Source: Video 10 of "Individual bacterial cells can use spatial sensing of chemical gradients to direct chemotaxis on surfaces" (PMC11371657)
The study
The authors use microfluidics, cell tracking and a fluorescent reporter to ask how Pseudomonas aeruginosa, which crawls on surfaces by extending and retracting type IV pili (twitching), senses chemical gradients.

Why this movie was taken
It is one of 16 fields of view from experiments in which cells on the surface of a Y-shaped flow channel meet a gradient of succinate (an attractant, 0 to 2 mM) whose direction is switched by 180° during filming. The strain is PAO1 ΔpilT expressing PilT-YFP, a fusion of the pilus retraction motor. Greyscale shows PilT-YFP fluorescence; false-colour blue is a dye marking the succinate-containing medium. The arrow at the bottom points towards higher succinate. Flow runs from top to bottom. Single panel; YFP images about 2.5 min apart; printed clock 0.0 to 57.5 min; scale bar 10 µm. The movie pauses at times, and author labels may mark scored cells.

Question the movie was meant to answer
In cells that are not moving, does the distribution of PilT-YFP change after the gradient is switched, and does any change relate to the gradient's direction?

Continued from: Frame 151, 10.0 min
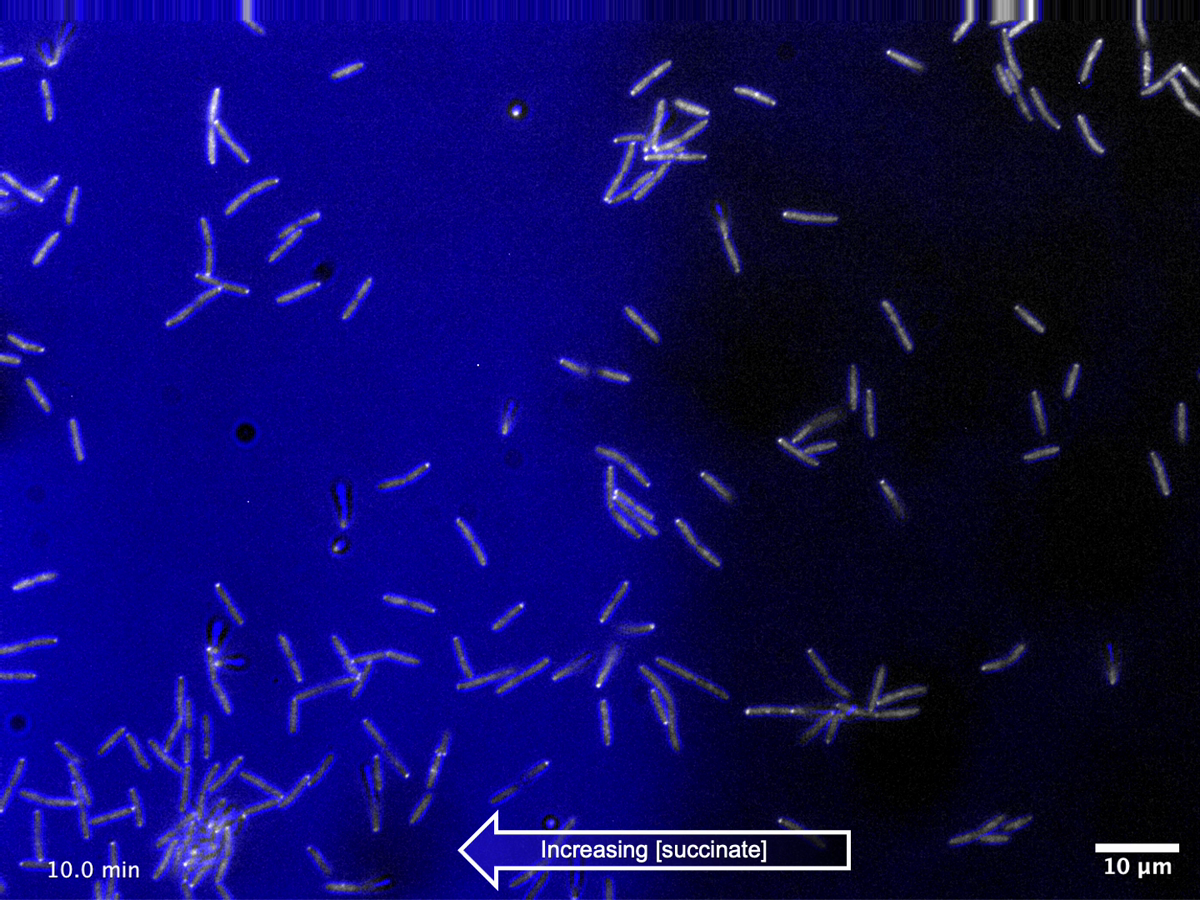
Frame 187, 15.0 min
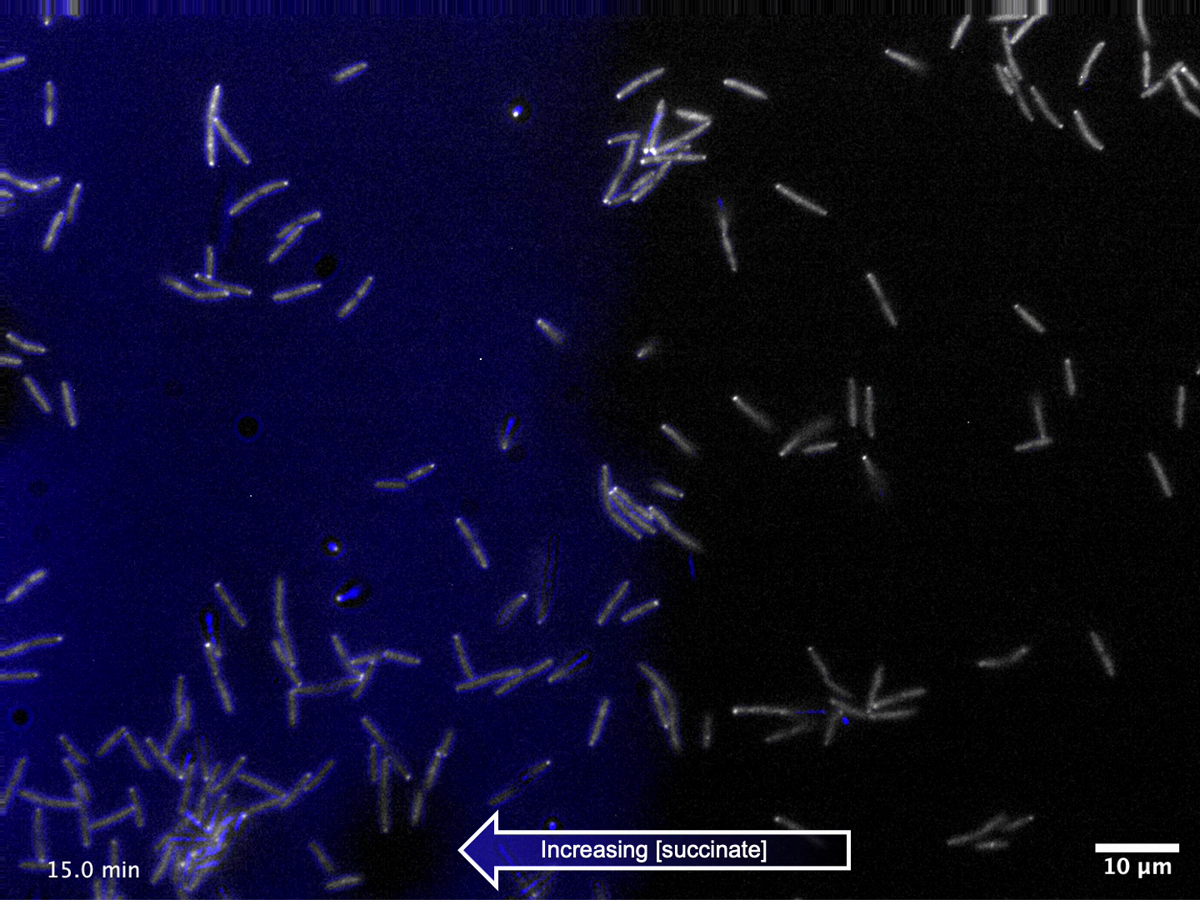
Succinate still increases in the original direction, so these cells are completing a longer baseline, not responding to a reversal. The dye dims throughout with its edge roughly in place, so probably a display or dye change rather than a switched gradient.

Twitching carries several isolated rods on the succinate-poor side up-gradient and against the flow. One leaves its small group and another nears the steep band, each travelling about 7 µm in 5 min with the brighter PilT-YFP pole leading; others creep about 3 µm. The local preference is becoming more consistent, though still uncounted.

The sister comparison I proposed fails: one sister has probably moved several micrometres up-gradient, and the other is no longer identifiable. In the succinate-rich stream, one rod has apparently divided into two short daughters, while another pivots about its attached end. Most stationary cells show no convincing PilT pole swap.

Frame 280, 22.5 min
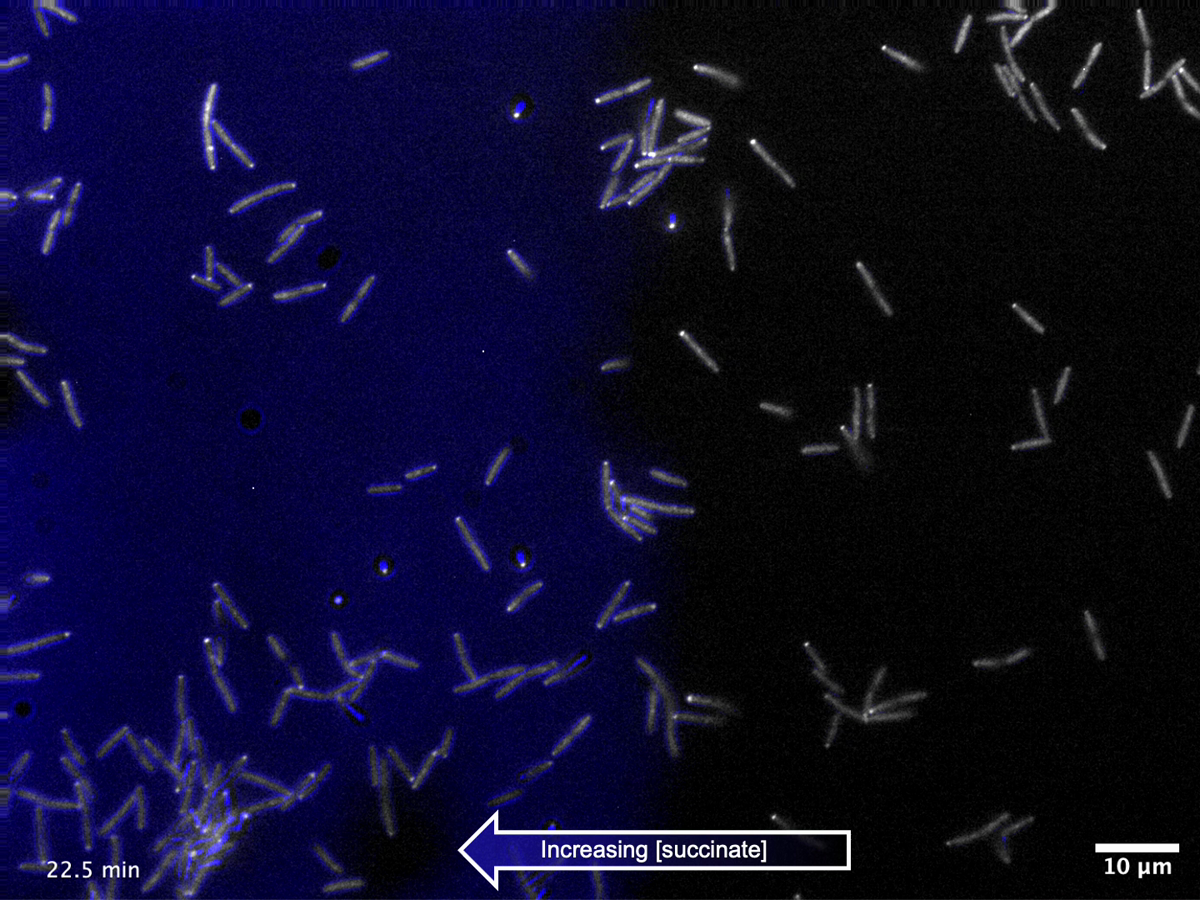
The succinate gradient still has its original direction, so this is more baseline. Three isolated rods in and beside the steep band twitch fairly steadily, two covering about 9–10 µm and the third about 6 µm. Each leads with its brighter PilT-YFP pole, as expected if pili there pull it forward.

All three also climb upstream, and earlier notes gave flow too little weight. In other work, flow pivots *P. aeruginosa* around its pilus-anchored pole, so the cell then crawls upstream; the blurred, probably lifted downstream ends of several rods fit this. Flow alone does not readily explain their sideways drift toward succinate.

Farther downstream, a rod leaves the star-shaped cluster, bright pole first, and joins rods at the band edge. Attachment is also turning over: one near-band rod disappears by 22.5 min, while another appears at 20 min and is probably upright by 22.5 min. Most stationary cells show no clear PilT pole swap.

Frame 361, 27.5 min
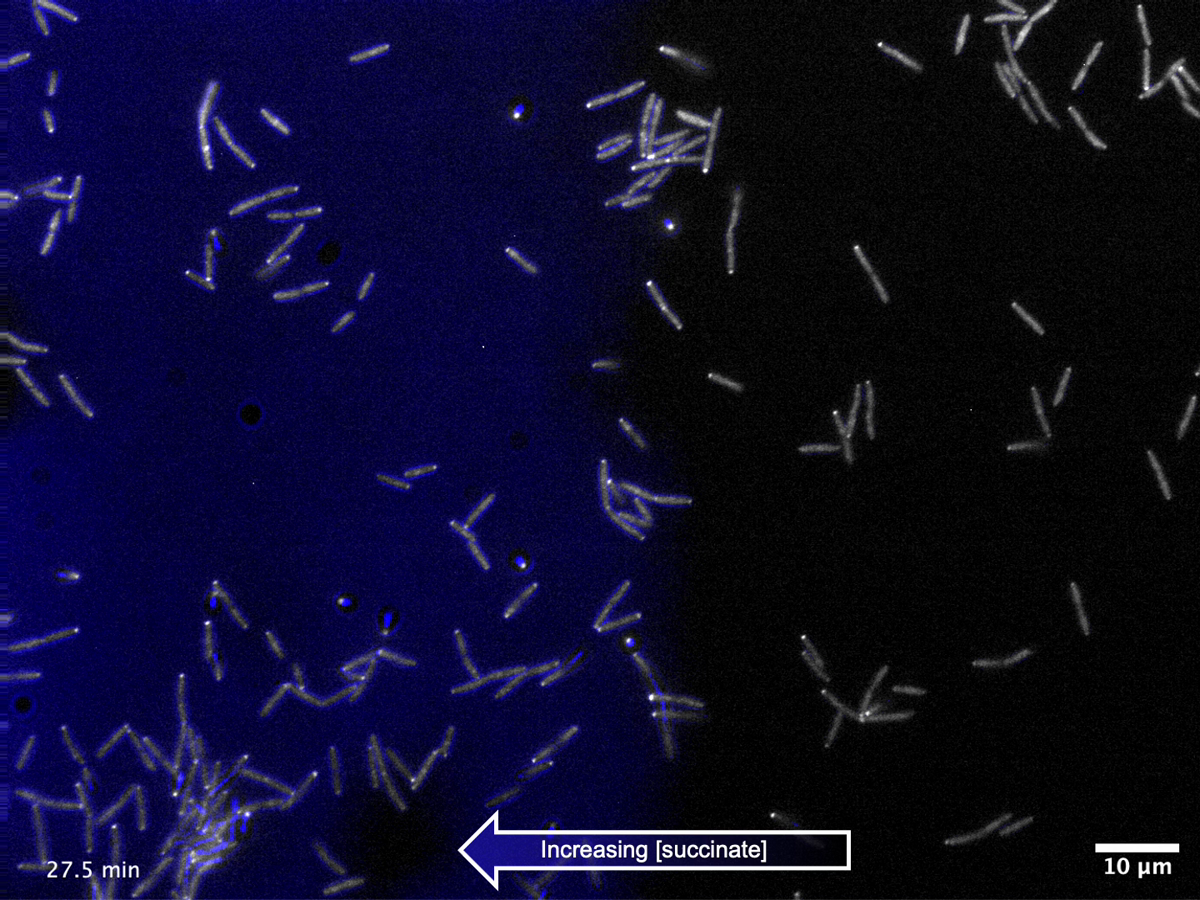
The cells are still in the original gradient, and PilT is now also appearing at a probable division site. The isolated rod entering the steep band advances another 7 µm or so, bright pole first, and by 25 min it has gained a mid-cell PilT-YFP spot that persists at 27.5 min. The motor is probably gathering at the future new poles. This qualifies my 10 min remark that new poles carry little PilT: some may be loaded before separation, so division alone could create bright spots after the switch. In the succinate-rich stream, two rods have divided into short daughters.

A second rod approaching the band and one leaving the band-edge cluster each climb about 7 µm up-gradient and upstream. By contrast, a rod in the rich stream moves about 6 µm downstream to touch a neighbour, so movement is not uniformly upstream. Near the upper band cluster, a rod appears to stand upright at 25 min and probably lies down against the group by 27.5 min. Most stationary cells show no clear pole swap.

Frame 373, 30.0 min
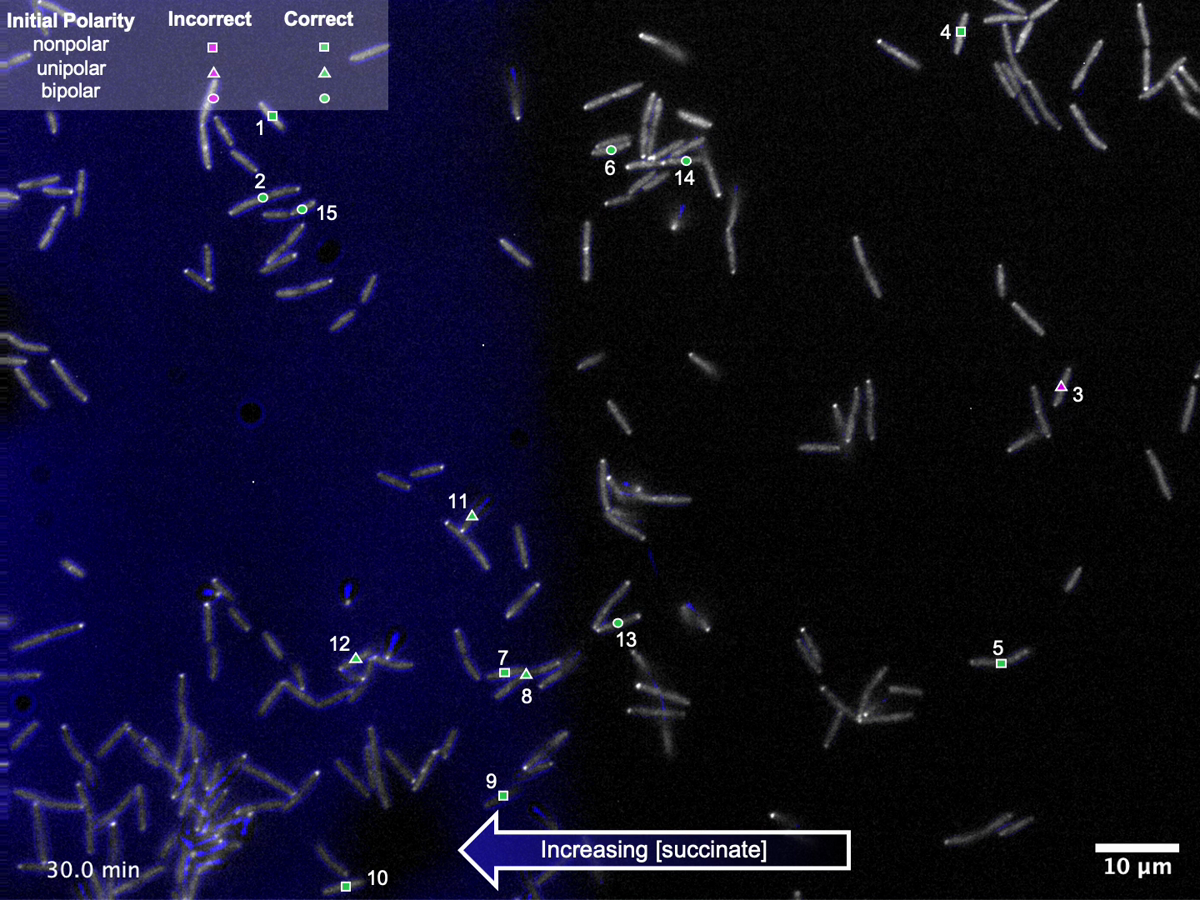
The succinate environment is now starting to shift. The dye edge retreats about 11 µm toward the rich side, so cells that sat in the steep band, including scored cells 6, 13 and 14, probably experience falling succinate while the arrow still gives the original direction. This may be the start of the switch, and it briefly mixes a drop over time with the spatial cue.

The authors now mark 15 cells by initial polarity: six nonpolar, four unipolar and five bipolar. Fourteen are labelled correct and one incorrect (cell 3), probably judging later repolarisation against the new gradient. I see no convincing PilT-YFP pole swap in them yet.

Twitching continues up-gradient and upstream, about 2–4 µm in two isolated rods. The rod with the mid-cell PilT spot has probably moved about 11 µm and swung around; mid-cell is now its brightest site, supporting motor loading before division. Two upright cells in the rich stream appear to have tipped toward the surface, perhaps disturbed by changing flow.

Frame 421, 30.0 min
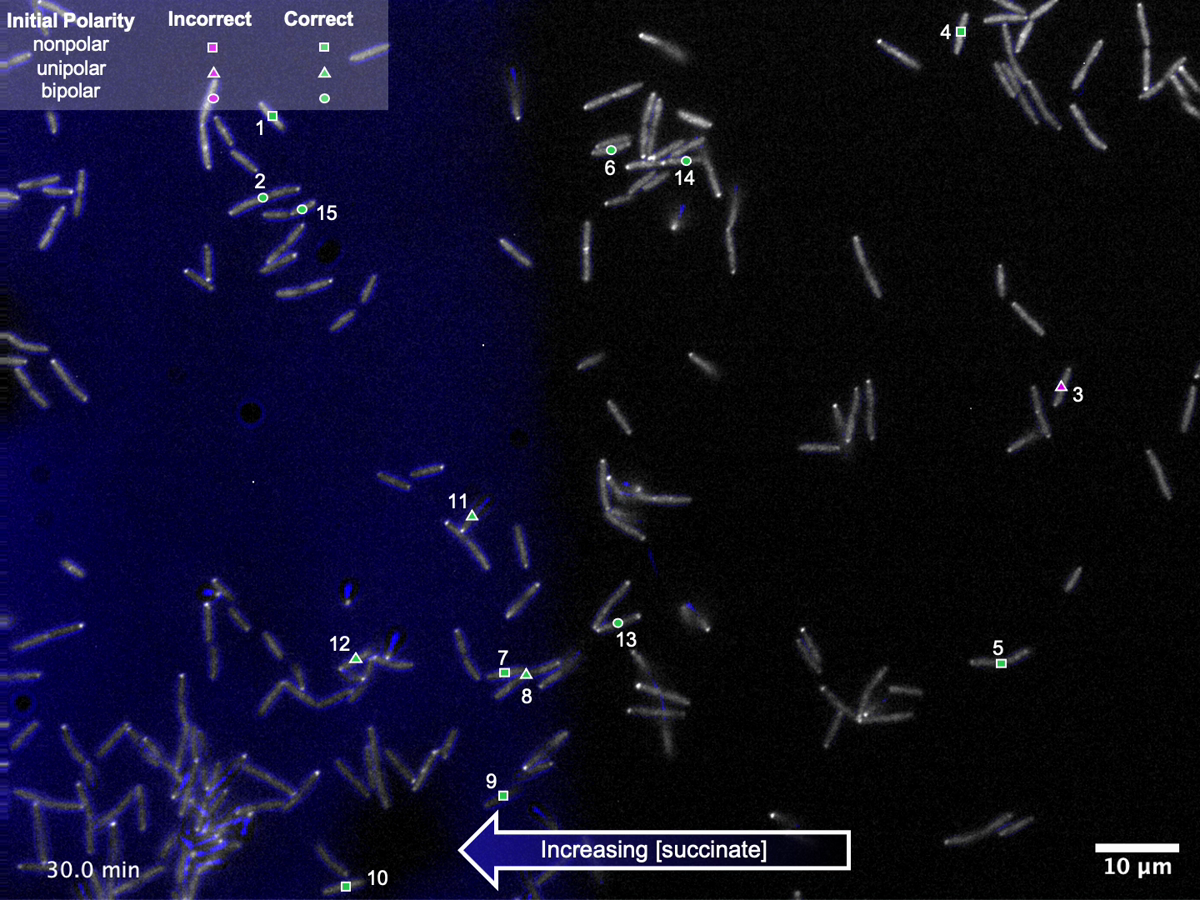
No biological time passes here: the clock stays at 30.0 min, and every cell keeps its place and PilT-YFP pattern. The movie is holding one image, so this adds no evidence that the motor is stably anchored or that the marked cells are stationary.

The positions of the marked cells do set up a useful test. Nine (1, 2, 7–12 and 15) lie in the succinate-rich stream and should experience a fall when the gradient reverses. The other six (3–6, 13 and 14) lie on the poor side and should experience a rise. If PilT builds toward the new up-gradient pole in both groups, neither a rise nor a fall over time alone would readily explain the direction, favouring comparison between a cell's two ends. The six initially nonpolar cells could gain a pole without losing an old one, while unipolar cells 3, 8, 11 and 12 offer the clearest chance to see a true swap.

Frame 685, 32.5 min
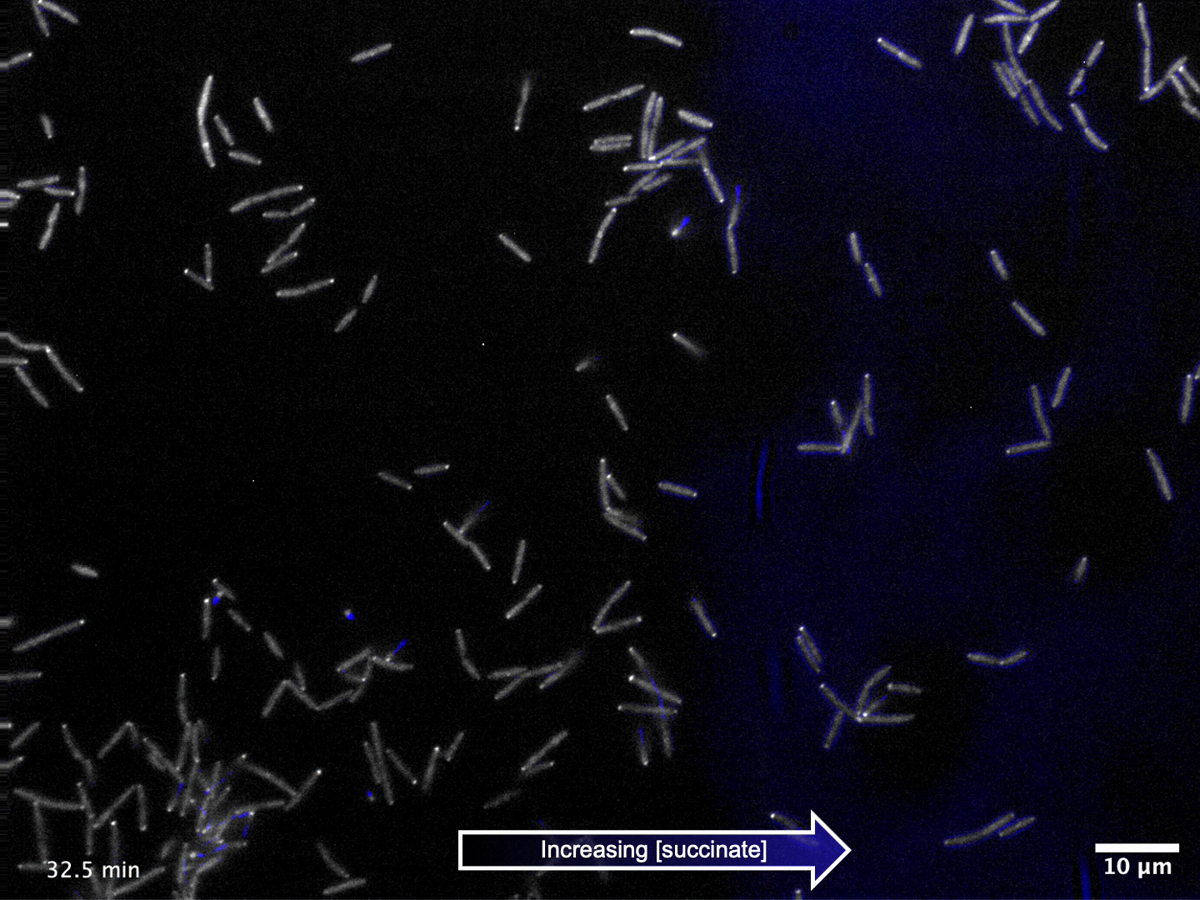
The succinate gradient has now reversed, giving stationary cells their first test of opposite ends in the new direction. The formerly succinate-rich side has lost its dye, so cells 1, 2, 7–12 and 15 experience a fall, while cells 3–5 now sit in dyed medium. Cells 6, 13 and 14 remain outside or at the new dye edge, so my earlier prediction that all six poor-side cells would see a clear rise was too broad.

PilT-YFP has not clearly exchanged poles. The pole of cell 2 facing the new succinate stream looks brighter, but it already carried a spot, and dye loss sharpens contrast. Relocation probably lags behind sensing. One isolated rod still twitches about 3 µm upstream with its bright pole leading, now away from succinate, suggesting retained polarity, flow guidance or movement before the switch. A long rod on the newly rich side has apparently divided, adding new poles unrelated to sensing.

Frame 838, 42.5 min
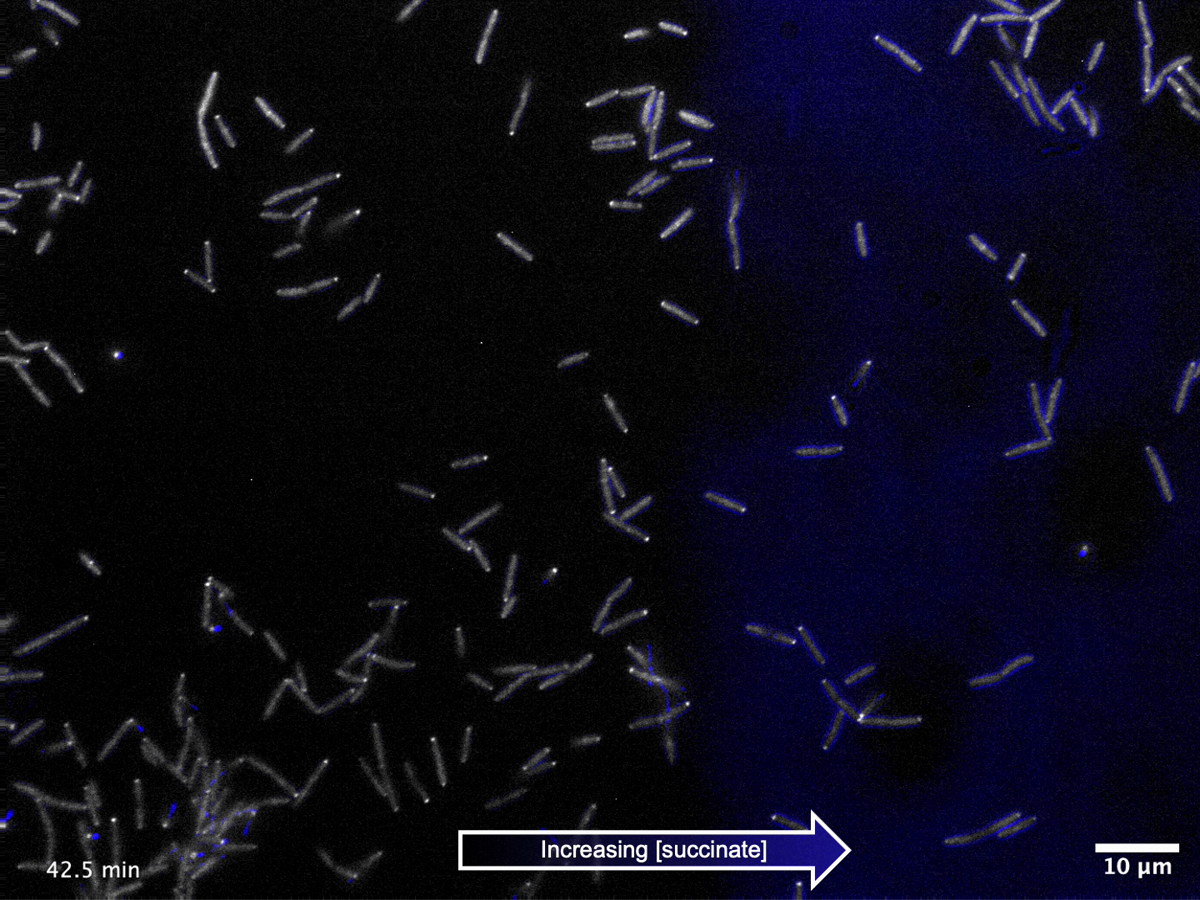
Stationary cells are now redistributing PilT-YFP, about 10 min into the reversed gradient, and mostly toward the new succinate side. Cell 14, which carried its main spot at the old up-gradient end, has dimmed there by 40 min while its opposite pole rises to about twice body brightness. Cell 13 keeps its new up-gradient spot and loses the other. Cells 6 and 7 brighten at the pole facing succinate. Cell 12 has lost its old up-gradient spot by 37.5 min, though that fading began before the switch. Cell 3 does the reverse, gaining a down-gradient spot and then dimming at its up-gradient pole, as its "incorrect" label suggests. Cells 7 and 12 lost succinate as the streams exchanged, while 6, 13 and 14 lie near the new dye edge.

Some cells also crawl up-gradient. Cell 2 drops its down-gradient spot and advances about 4–5 µm behind the other. An isolated rod beside the band enters dyed medium by about 6 µm, slightly downstream, so upstream crawling cannot explain it. The rod that was climbing away from succinate stalls after about 37.5 min and now shows PilT at both poles, though its lifted end has also settled. The star-shaped cluster loses rods and opens up.

